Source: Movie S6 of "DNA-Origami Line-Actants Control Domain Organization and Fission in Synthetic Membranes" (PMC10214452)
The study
The authors build DNA-origami tiles carrying cholesterol and tocopherol anchors, designed to sit at the boundary between liquid-ordered (Lo) and liquid-disordered (Ld) lipid domains. They test what the tiles do to domains on giant unilamellar vesicles. No living cells are filmed.

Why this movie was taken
It follows one representative tile-decorated vesicle placed in a hyperosmotic solution (outside osmolarity about 1.28 times the inside). A DNA fuel strand, which detaches the cholesterol anchors from the tiles, was added about 2 min before acquisition began. Texas Red-DHPE labels the Ld phase (bright in epifluorescence, grey scale); Lo is unlabelled and looks dark. The caption lists bright-field and epifluorescence; the two frames checked are both single-panel fluorescence images, so where bright-field appears is unsure. The printed clock counts seconds from the start of acquisition, 0.0 to 220.8 s. Scale bar 10 µm.

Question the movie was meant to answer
After fuel addition, do the vesicle's shape and its lipid domains change, and if so how?

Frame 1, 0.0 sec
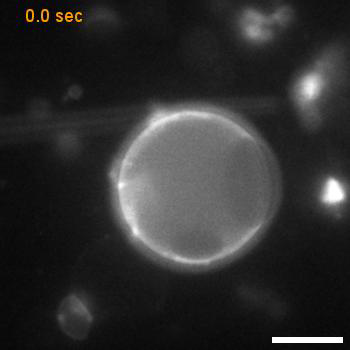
The vesicle is a closed lipid bilayer about 21 µm across, separated into a liquid-disordered (Ld) phase that holds Texas Red-DHPE and a tighter-packed liquid-ordered (Lo) phase that largely excludes it. Every Lo/Ld boundary costs energy per unit length (line tension), so bare domains normally merge to shorten it. The tiles, with cholesterol favouring Lo and tocopherol favouring Ld, are designed to sit on that boundary, where they should lower its cost and stabilise separate domains. Fuel detaches the cholesterol anchors, so tiles should lose their hold on the boundary and line tension should rise. The hyperosmotic bath draws water out, leaving spare membrane that lets a domain bulge or bud instead of staying on a taut sphere.

Two minutes after fuel, the large Lo domain already bulges. Ld membrane forms most of the bright rim, with a gap roughly 12 µm wide on the side facing the bright aggregate. Across that gap a faint outline lies about 12.6 µm from the vesicle's centre, against 10.9 µm elsewhere, so the Lo membrane stands some 1.7 µm proud of the sphere as a shallow lobe with no neck. A dim patch on the next side of the vesicle is probably a second Lo domain. Tiles are unlabelled here, so how many have already left the boundary cannot be seen, nor can the shape before fuel.

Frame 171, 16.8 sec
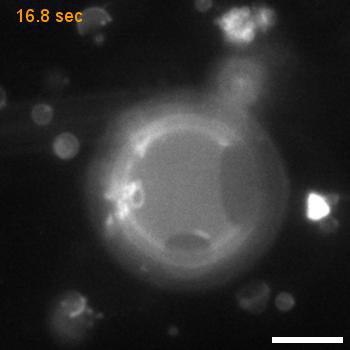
The vesicle keeps two separate Lo domains through this interval, and they do not merge. A sweep through the midplane at 1.6–2.4 s shows how they lie: the Ld rim, about 21 µm across, dims over some 10 µm beside the large Lo domain and is unbroken elsewhere, so the small domain sits wholly on one hemisphere and the large one mostly so. Focus then settles in that hemisphere, so the sharper domains and broader halo from 2.8 s on are not growth. The dim patch suspected earlier is a real Lo domain, about 6–7 µm wide along the rim and foreshortened by the sphere's curvature. Both borders are smooth and hold position, as expected for fluid domains whose line tension rounds them, whether or not tiles remain there. How far the unlabelled Lo membrane protrudes cannot be judged in this view.

Dye-rich Ld membrane is more mobile: the strand on the side opposite the large Lo domain lengthens, curls and shortens, while the looped clump beside it rearranges. These may be tubes or folds storing area freed by osmotic water loss, though attached lipid debris is possible. A short bright streak also lies on the small domain's border, on the side toward the large domain. A blurred neighbouring vesicle drifts in to overlap the rim; it came from outside and is not a bud.

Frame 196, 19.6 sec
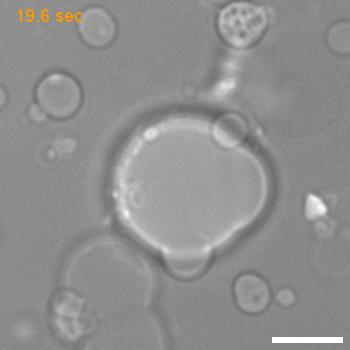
Both Lo domains are bulging out of the vesicle, the geometry expected when line tension contracts their boundaries and water loss supplies slack membrane. Bright-field now shows the whole membrane by refraction, including Lo membrane that the dye leaves dark. Where the small Lo patch lay, a roughly hemispherical cap about 7 µm wide projects nearly 4 µm, meeting the body at sharp kinks. The large Lo domain forms a broader, shallower lobe, with a gentle indentation at its lower border. The smaller cap has gone further toward a bud, but its base remains wide and open.

These shapes hold steady over the last second. The small cap almost certainly predates the switch from fluorescence, because a bulge this size could hardly form within the blank second between the two modes; the large lobe was already faintly outlined at the start. Fuel-driven tile loss would favour such bulging, but neither tiles nor line tension is measured here. A small round vesicle about 5 µm wide straddles the rim at the large lobe's upper border and may be attached or merely overlap it.

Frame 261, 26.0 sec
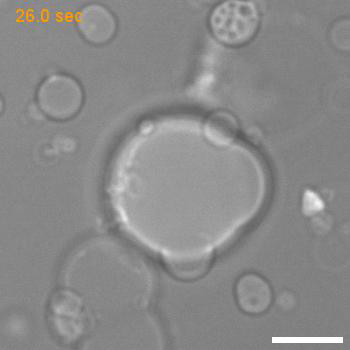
The two Lo bulges stay at nearly the same stage for these six seconds, so line tension, membrane bending and the available slack area look roughly balanced for now. The smaller cap still projects about 4 µm from an open base just over 7 µm wide. Its kinked edges have not drawn together into a neck, and the large lobe keeps its shallow indentation. Further budding probably needs either a costlier boundary, as tiles leave, or more spare area from water loss, but this movie cannot show which is limiting.

The smaller structures are more mobile. The clump on the side away from the large lobe keeps flickering, as expected of loose tubes or folds driven by thermal motion. A small bright body on the rim shifts slightly and takes on a ring-like look, probably by moving in focus. The small round vesicle at the large lobe's upper border shifts about 1 µm, staying at the same lobe border about 10 µm from the mother's centre, while the nearest small free vesicles barely move. The shift fits a turn of a few degrees of the whole mosaic that also carries the small cap slightly along, so attachment becomes more likely but remains unproven.

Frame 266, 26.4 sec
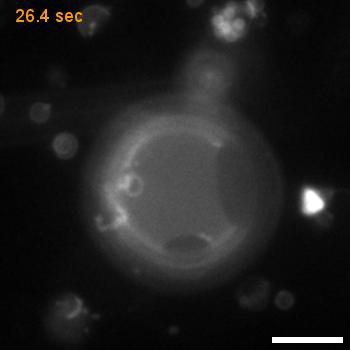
Texas Red-DHPE now confirms that both outward bulges belong to the Lo phase, with Ld membrane forming the rest of the body. The dye-poor face of the large domain lies on the broad lobe, and its border, about 11 µm across, ends near the shallow indentation. The smaller dye-poor oval, about 7 µm wide, adjoins the open base of the cap and matches its width, so it is probably that domain seen obliquely. Only the imaging mode changed over these 0.4 s. Curvature following phase supports line tension pulling at the borders, though fuel's contribution remains unmeasured.

Dye-rich membrane on the side away from the large lobe forms a ring about 2.4 µm across, also faintly visible in bright-field, and a strand curling outside the rim. Both fit stored excess membrane, but attached debris is still possible. The small vesicle at the large lobe's border shows no clear dye ring, so it may be Lo-rich or out of focus; whether it is a bud stays open.

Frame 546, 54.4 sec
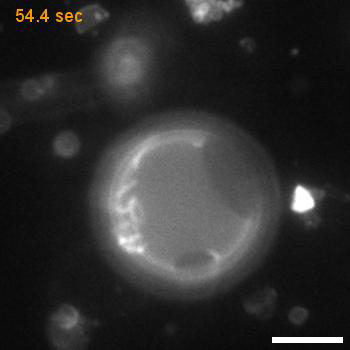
The vesicle keeps its two Lo domains separate over these 28 s, while the whole mosaic turns. The large Lo domain swings about 25° around the rim, away from the small one. The small domain and the folded Ld membrane on the far side turn the same way, but less, so part of the change is probably vesicle rotation. The Ld rim between the two domains roughly doubles to 9 µm, through domain drift or tilt. Either way, they are not approaching to merge. The large border still spans 12–13 µm and the small oval 6–7 µm, so neither base has visibly narrowed, but this dye cannot show how far the Lo bulges protrude.

Excess Ld membrane reorganises most: the outer strand is gone by 31 s, and the ring gives way to a row of loops and zigzags along the rim. That fits tubes or folds storing slack area better than rigid debris. The blurred neighbour drifts away, confirming it was separate.

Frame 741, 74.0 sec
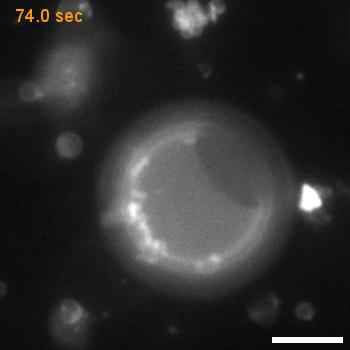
The vesicle's small Lo domain closes from view over these 20 s. Its dye-poor oval, nearly 6 µm wide at the start, shrinks along the rim to about half its width by 68 s and a quarter by 72 s, and is gone by about 72.5 s. The bright streak that had lain on its border moves in over the site, leaving Texas Red-DHPE-bright Ld membrane with knots on the rim. Two processes could do this. Line tension may be closing the bulge's base into a neck, bringing Ld membrane together beneath an unlabelled bud. Alternatively, the vesicle may be rolling that domain behind its edge, and the large Lo domain does reach further across the visible face meanwhile. Rolling should mainly flatten the oval toward the rim and carry it outward, yet its centre shifts outward by only about 0.5 µm while it shortens along the rim. That favours a contracting base, though glare at the rim also erodes its contrast. The two Lo domains did not merge: no contact is seen.

The large domain's border stays smooth and roughly 13–14 µm long, so it shows no constriction. Excess Ld membrane stays mobile: the loops condense into a bright band along the rim, and a faint wedge appears outside it from about 68 s, probably a tube or fold.

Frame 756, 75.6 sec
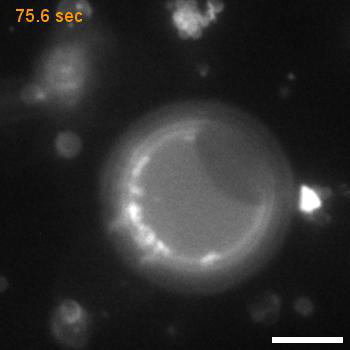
The vesicle holds its domain pattern over these 1.6 s. The large Lo domain keeps a smooth border spanning 13–14 µm, with no sign of its base constricting. The apparent swelling and shrinking of the rim is a focus sweep, not a shape change.

The sweep does test the missing small domain. Ld membrane stays continuous around its former site at each focal depth, so that domain was not simply out of focus. Had it rolled onto the upper or lower face, some dimming might be expected inside the outline, yet the Ld face looks even. This slightly weakens rolling and leaves a closing neck possible, but an Lo bud would be dark here, so budding remains unproven.

Excess Ld membrane clearly extends in depth: a forked projection reaches outside the rim at another focal level, and the original band of bright knots returns with only small rearrangements. That fits membrane tubes or folds attached to the surface, perhaps holding slack area.

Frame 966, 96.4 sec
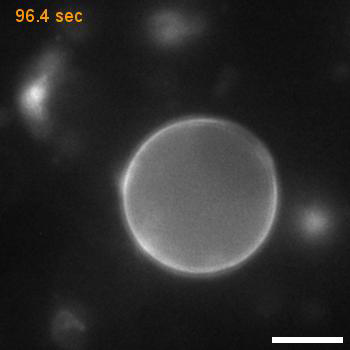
The vesicle keeps its domain pattern over these 21 s. The apparent loss of the large Lo domain and the bright folds is a focus change, because both return at 92.8 s when the earlier depth is revisited. The Lo border still spans about 13–14 µm, so this domain shows neither constriction nor merging.

Focusing nearer the midplane shows how the membrane is arranged. Texas Red-labelled Ld membrane forms most of a thin rim about 21–22 µm across. The rim dims and flattens slightly, with a slight corner, only beside the large Lo domain, which probably lies mainly on one hemisphere and just reaches the midplane. No small Lo domain appears at any depth. That further weakens simple rolling, though a dark bud or a blurred oblique patch could still escape detection.

Excess Ld membrane also sits mostly on one hemisphere. At another depth a short projection and a small ring appear at the rim, as expected of tubes or small vesicles, so not all the stored area lies in the main band.

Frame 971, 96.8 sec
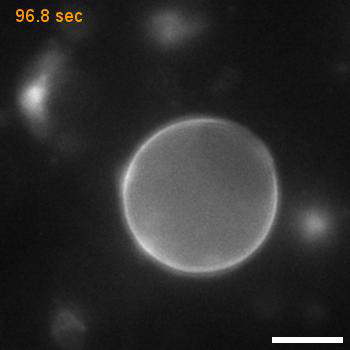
The vesicle does not visibly change over these 0.4 s. Texas Red-labelled Ld membrane still forms a smooth, nearly circular rim about 21 µm across. It remains dim and slightly flattened beside the large Lo domain, so that domain still seems to just reach this depth.

The slight corner there looks a little softer, but this is no more than a small focus or tilt change would produce, so it is not evidence that the Lo lobe is relaxing or budding. Domain closure would probably not show over so short a time anyway. The Lo membrane is unlabelled, so a dark bulge or bud outside the rim could still be missed at this depth.

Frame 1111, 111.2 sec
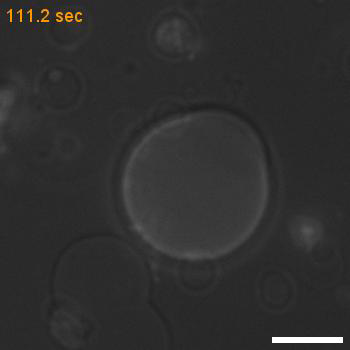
The small Lo domain has probably become a nearly closed bud. From the return of bright-field at about 97 s, a round body about 5 µm wide sits against the rim at that domain's last position, and the mother's contour runs unbroken across its base. The earlier cap had an open, kinked base. Line tension would draw such a base into a neck, and the size fits: a cap about 7 µm wide and 4 µm high has roughly the membrane area of a 5.3 µm sphere. The body also behaves as if tethered. Between 98 and 104 s it slides about 1 µm along the rim, but its distance from the mother's centre stays at 12.0–12.1 µm, while that of the nearest free vesicle varies about four times as much. No neck is resolved, and a separate vesicle stuck to the mother could slide in the same way.

The large Lo lobe stays attached, with a flattened, cornered contour but no narrowed base. The vesicle's apparent shrinkage after 104 s is defocus. Faint shadows inside the opposite rim and a tiny projection show that the Ld folds persist. Texas Red-DHPE is returning as the bright-field fades.

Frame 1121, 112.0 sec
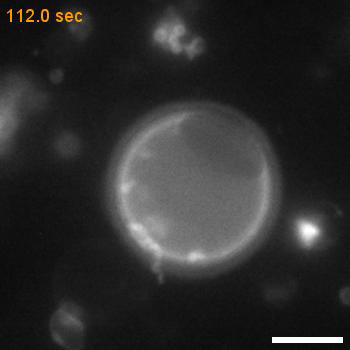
The case for the small Lo domain being a nearly closed bud gets stronger. With Texas Red-DHPE visible again, the roughly 5 µm body pressed against the rim in bright-field gives no distinct dye signal, and a dye-rich spot about 2.2 µm wide sits on the mother's Ld rim exactly at its base. That spot derives from the streak on the vanished domain's border. Since 93 s it has slid about 2 µm along the rim toward the main folds, the same direction in which the body slid in bright-field. Ld membrane gathered around a narrow neck would do this, whereas an ordinary fold would have to follow the body by coincidence. No dark gap interrupts the rim, so any remaining opening is too small to resolve. Some clearly separate vesicles nearby are also dye-poor, so overlap is not formally excluded.

The large Lo domain is still open: its smooth border spans 13–14 µm, as before. The Ld folds remain as bright knots along the opposite rim, with a thin process reaching about 4 µm outward. Its tip shifts slightly over 0.4 s, as expected for a flexible membrane tube holding spare area.

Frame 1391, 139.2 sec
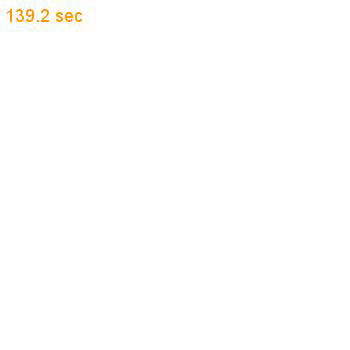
The vesicle keeps its large Lo domain open and attached through the last readable view at 138.8 s; the current frame is saturated, probably by bright-field light, so it shows nothing about shape or budding. As focus moves deeper into the hemisphere holding the domain, its border appears as a smooth arc about 12–13 µm across, bowing into the Ld face. That rounding fits line tension in fluid membrane, and the small differences from earlier spans come with focus, so they are not evidence of constriction. The midplane rim is still nearly circular and about 21–22 µm across, so no large shape change is evident. When focus crosses to the opposite hemisphere near 131–132 s, its Ld face is even and shows no dark patch, which again argues against the small domain having rolled there.

The dye-rich spot at the suspected bud's base draws out into a streak about 3 µm long between 119 and 128 s, so it is mobile Ld membrane rather than a fixed point. It also moves back along the rim by about 10°, nearly 2 µm, toward the large domain by 134 s; where the dark body itself lies cannot be seen meanwhile. The neighbouring folds resolve as shifting clusters of roughly micrometre-sized knots, some extending over the Ld face, probably tubes or small vesicles holding spare area.

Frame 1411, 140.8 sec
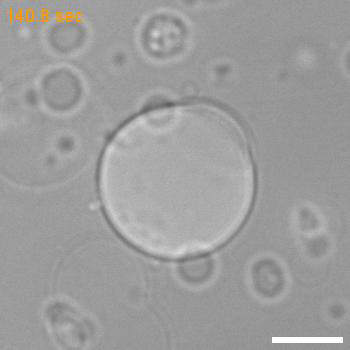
The suspected bud of the small domain is still at the rim, and it has moved together with the Ld knot at its base. Since 111 s the dye-poor body, still about 5 µm wide, has travelled about 13° around the vesicle toward the large lobe, nearly 3 µm, yet it remains about 12.4 µm from the mother's centre. The knot moved about 10° the same way while bright-field was off. A free neighbour would have to stay in contact and follow the knot by chance, so a tether is now the likelier reading, although no neck is resolved. Bright texture persists at its base.

The large Lo domain is still an open, shallow lobe. Its broad contour leaves the Ld body at two gentle kinks 12–13 µm apart, matching the domain's border in fluorescence, and its soft double edge suggests that it slopes out of this plane. Line tension is apparently not overcoming bending and available membrane area enough to form a neck here. The other round body, which straddles the rim beside this lobe, sits where a similar vesicle sat in the first bright-field view: at the same lobe border, about 10 µm from the mother's centre, although the large domain has since swung by nearly 50°. If it is the same body, it has turned with the mother and is probably attached too, perhaps as a docked vesicle or an older dye-poor bud.

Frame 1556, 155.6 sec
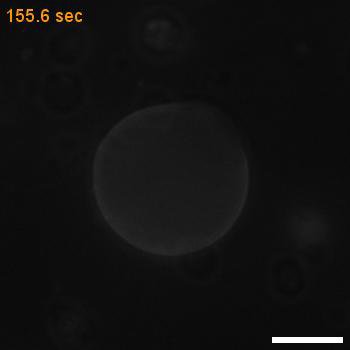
The vesicle keeps its large Lo domain as an open, attached lobe, with no sign that line tension has pulled its base into a neck. In the current view, Texas Red-labelled Ld membrane forms a smooth rim about 21–22 µm across that dims and flattens over some 10–12 µm beside the lobe. The exact span depends on focal depth, so it is not evidence of constriction.

Bright-field through this interval shows the suspected bud of the small domain still against the rim, about 5 µm wide and without distinct dye signal. It slides another 5°, about 1 µm, toward the large lobe, but its distance from the mother's centre stays at 12.3–12.5 µm, while the nearest free vesicle recedes by more than 3 µm. That clearly favours tethering over chance overlap, although adhesion without a neck would look the same. The Ld rim crosses its base unbroken and without a compact bright knot at this depth, so no neck is resolved. The round body beside the large lobe also keeps its place. The Ld folds are only a diffuse glow, probably out of focus.

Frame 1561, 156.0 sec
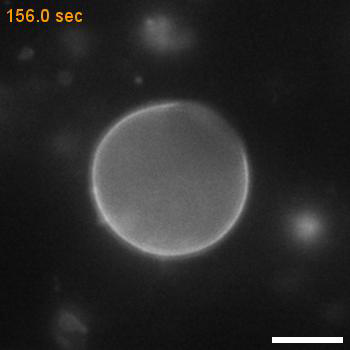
The vesicle does not visibly change over these 0.4 s; the bright-field light has gone and Texas Red-DHPE is readable again. Labelled Ld membrane still forms a smooth rim nearly 22 µm across, and the large Lo domain is still open, spanning about 11–12 µm. The Ld rim ends fairly sharply at one border of this domain, where a much dimmer, blurred contour continues slightly outside the line of the rim. That fits a small kink where the Lo lobe begins, with its faint signal coming from residual dye or out-of-focus membrane. No neck is forming at its base.

The site of the suspected small bud gives no distinct dye signal, and the Ld rim passes it unbroken. An Lo bud would look like this, but so would an overlapping dye-poor vesicle, so the question stays open. A faint projection and an inner glow on the far side show that some Ld folds persist near this depth.

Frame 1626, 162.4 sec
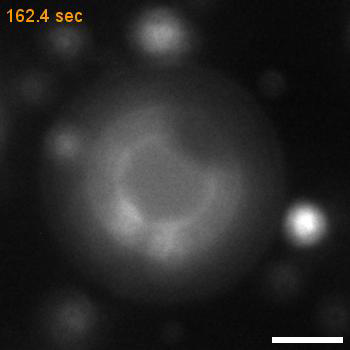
The vesicle keeps its large Lo domain open and attached; no budding, merging or swelling is visible over these 6 s. The apparent change is a focus sweep off the midplane, shown by free vesicles and the bright aggregate sharpening and blurring in step with it. The expanding halo and shrinking inner ring are therefore not a shape change.

Near 159–160 s, the sweep passes through the hemisphere holding the domain. Its border is a smooth arc about 13 µm across, bowing into the Texas Red-labelled Ld face. That matches earlier views at this depth, so line tension still keeps the border rounded without narrowing the base.

The Ld folds resolve as clustered knots along the far rim, with a short outward projection that shifts over about a second, as flexible tubes or small attached vesicles would. One knot lies within about 2° of where the dye-poor body was last seen, so an Ld knot still marks the suspected bud's base after the body's slide toward the large lobe. Smaller knots lie near both ends of the Lo border. No second Lo domain appears on this face, which argues slightly against it having rolled there; the bud itself would be dark here.

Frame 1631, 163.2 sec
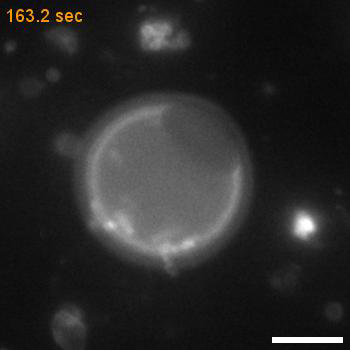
The vesicle stays phase-separated, with its large Lo domain open and attached. No budding or merging occurs in these 0.8 s, and the apparent contraction is focus moving back toward the midplane. At 162.8 s the domain's border is a smooth arc about 12 µm across, bowing into the Texas Red-labelled Ld face. Closer to the midplane, the Ld rim, about 21 µm across, ends at two points about 12–13 µm apart. Line tension therefore still rounds the border without drawing its base into a neck.

The Ld folds occupy more than one depth: knots over the face blur as others on the rim sharpen. A curved process reaches 3–4 µm outward from the main folds at both depths, as expected of a flexible membrane tube attached to the vesicle. Separate knots near the ends of the Lo border confirm that stored or attached membrane lies outside the main clusters. The Ld rim remains unbroken elsewhere, leaving the small domain's fate unresolved, since a dark Lo bud would not show.

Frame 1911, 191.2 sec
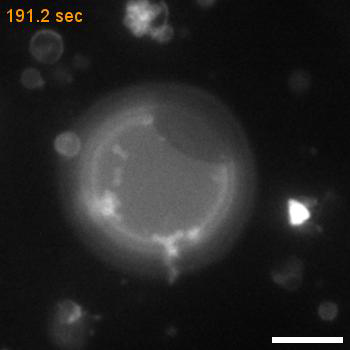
The large Lo domain stays open and attached through the steadiest view so far. Once focus settles in its hemisphere, by 167.6 s, the domain's border keeps the same smooth arc, about 12–13 µm across and bowing into the Texas Red-labelled Ld face, until 191.2 s. With depth nearly constant, this is better evidence than earlier spans that line tension is not closing the base on this timescale. The wider halo is again defocus, not swelling.

The Ld folds do move: the outer process extends, foreshortens and swings sideways between views about 5 s apart while its base stays on the rim, behaviour expected of a tethered, flexible tube driven by thermal motion. Knots on the Ld face also shift, but do not merge into one reservoir.

A dye-bearing vesicle nearly 4 µm wide stays beside the rim, but it holds its place in the chamber to within about half a micrometre, as it has since the start, while the mother shifts about 1 µm and the aggregate about 2 µm. It is probably resting on the substrate rather than stuck to the mother, and its dye argues against a pure Lo bud. The suspected bud of the small domain cannot be seen in this view.

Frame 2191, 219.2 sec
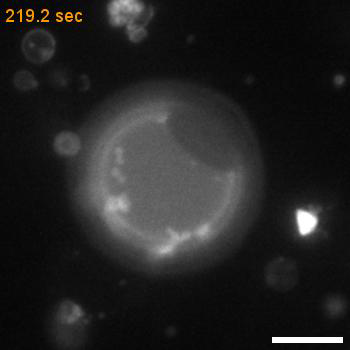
The large Lo domain remains an open, attached lobe: its smooth arc still spans about 12 µm and bows into the Texas Red-labelled Ld face. Over these 28 s at nearly constant depth, line tension keeps the border rounded without drawing the base into a neck. Near the end of the recording, bending cost or limited spare area probably still opposes closure, but tile loss is not measured.

The Ld folds reorganise without dispersing. The process that reaches beyond the rim shortens by about 1 µm within some 6 s, extends again more than once, and by 219.2 s its material lies as a streak along the rim. A flexible tube that bends and tilts through the focal depth would do this; loss of stored area need not be involved. Knots on the Ld face shuffle but stay separate.

The whole vesicle drifts about 1 µm while the dye-bearing neighbour stays put, as expected if that neighbour rests on the substrate. No second Lo domain reappears here; the suspected small bud, being unlabelled, cannot be followed.

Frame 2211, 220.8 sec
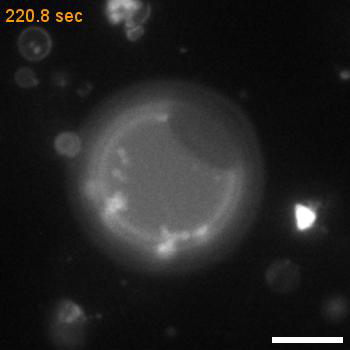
The recording ends with the large Lo domain still an open lobe. Over these 1.6 s, its smooth border still spans about 12 µm and bows into the Texas Red-labelled Ld face, so line tension rounds it without closing the base.

Only the Ld folds move. The streak along the far rim gathers into a compact knot within about a second, and a blurred patch brightens just outside the rim beside the largest cluster. Both fit flexible tubes bending or tilting through the focal depth, so neither shows that stored area was gained or lost.

Across the movie, the Lo domains bulged outward and no merging was observed. The large one was already a lobe at the start and never formed a neck. The small one shrank along the rim and vanished from fluorescence by about 72 s. A dye-poor body then stayed in contact at its site, sliding along the rim together with an Ld knot at its base, so it most likely became a nearly closed, still tethered bud, although no neck or release was resolved. Tile loss probably favours such budding, though this single vesicle cannot separate the fuel's effect from that of osmotic water loss.

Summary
Line tension at the Lo/Ld boundary favours shorter borders, by merging or by budding out of plane. The tiles should lower that cost; the fuel should release them, while osmotic water loss supplies spare membrane. The Ld phase (Texas Red-DHPE) covered most of a vesicle about 21 µm across, with one large and one small Lo domain. The large one already stood about 1.7 µm proud of the sphere at 0.0 s, and bright-field at 19.6 s showed both bulging, the small one as a cap 7 µm wide and 4 µm high. The two stayed separate. From about 55 s the small domain shrank along the rim and was gone from fluorescence by about 72 s, with Ld membrane continuous across its site. From 97 s a dye-poor round body, about 5 µm wide, lay against the rim there. Over the next 58 s it slid along the rim, first one way and then some 18° back, yet stayed 12.0–12.5 µm from the mother's centre, and a bright Ld knot at its base moved with it. This fits a nearly closed, tethered bud. The large domain remained an open lobe, 12–13 µm across, to 220.8 s. Ld folds or tubes rearranged throughout. Apparent swelling and shrinking came from focus changes.

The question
Largely answered for shape, not for cause. The vesicle and its domains do change: the Lo domains bulge (0.0–26.0 s), and the small one closes from the visible Ld surface (about 55 to 72 s) without contacting the large one. Budding of the small domain is the likeliest reading, because the body has the right size, place and lack of dye, and travels with an Ld knot that came from the vanished domain's border, while the nearest free vesicle drifts away. Movie S7 of the same study shows the same arrangement in another vesicle long after fuel: a round dye-poor bud with a bright Ld spot at its base, still attached after some 12 min. No neck or release was resolved here, and a separate vesicle adhering at the same spot is not strictly excluded. The large domain shows no closure. The change cannot be assigned to fuel, because there is no pre-fuel view, no visible tile signal and no unfuelled osmotic control.

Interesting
1. The small domain, not the large one, appears to have closed. Budding sets line energy against bending energy (PMC9224789), and in simple theory larger domains gain more from closing, so limited spare area or uneven tile coverage could be restraining the large one. Confidence is moderate that the small one closed, low for the reason. Label the tiles and the Lo phase, and vary osmolarity across many vesicles.

2. A second round body, about 5 µm wide and without a clear dye ring, sits at the large lobe's border at 19.6–26.0 s, and one of the same size is still there at 97–155 s, although the large domain has turned by nearly 50°. If it is one body it is attached, perhaps as a docked vesicle or as a bud formed before the recording. Confidence is moderate for attachment, low for its origin. A Lo dye with photobleaching would test whether either body still shares membrane with the mother.

3. Ld membrane forms mobile, partly outward folds or tubes, already suggested at 0.0 s and clear by 54.4 s, and one such piece marks the suspected bud's base. They may compete with buds for spare area; in other deflated vesicles, leaflet asymmetry makes tubes store the excess area (PMC6081385). I am fairly confident they are flexible membrane, less so of their role. Image them by fast confocal microscopy with and without tiles, and try to pull them in with micropipette suction.

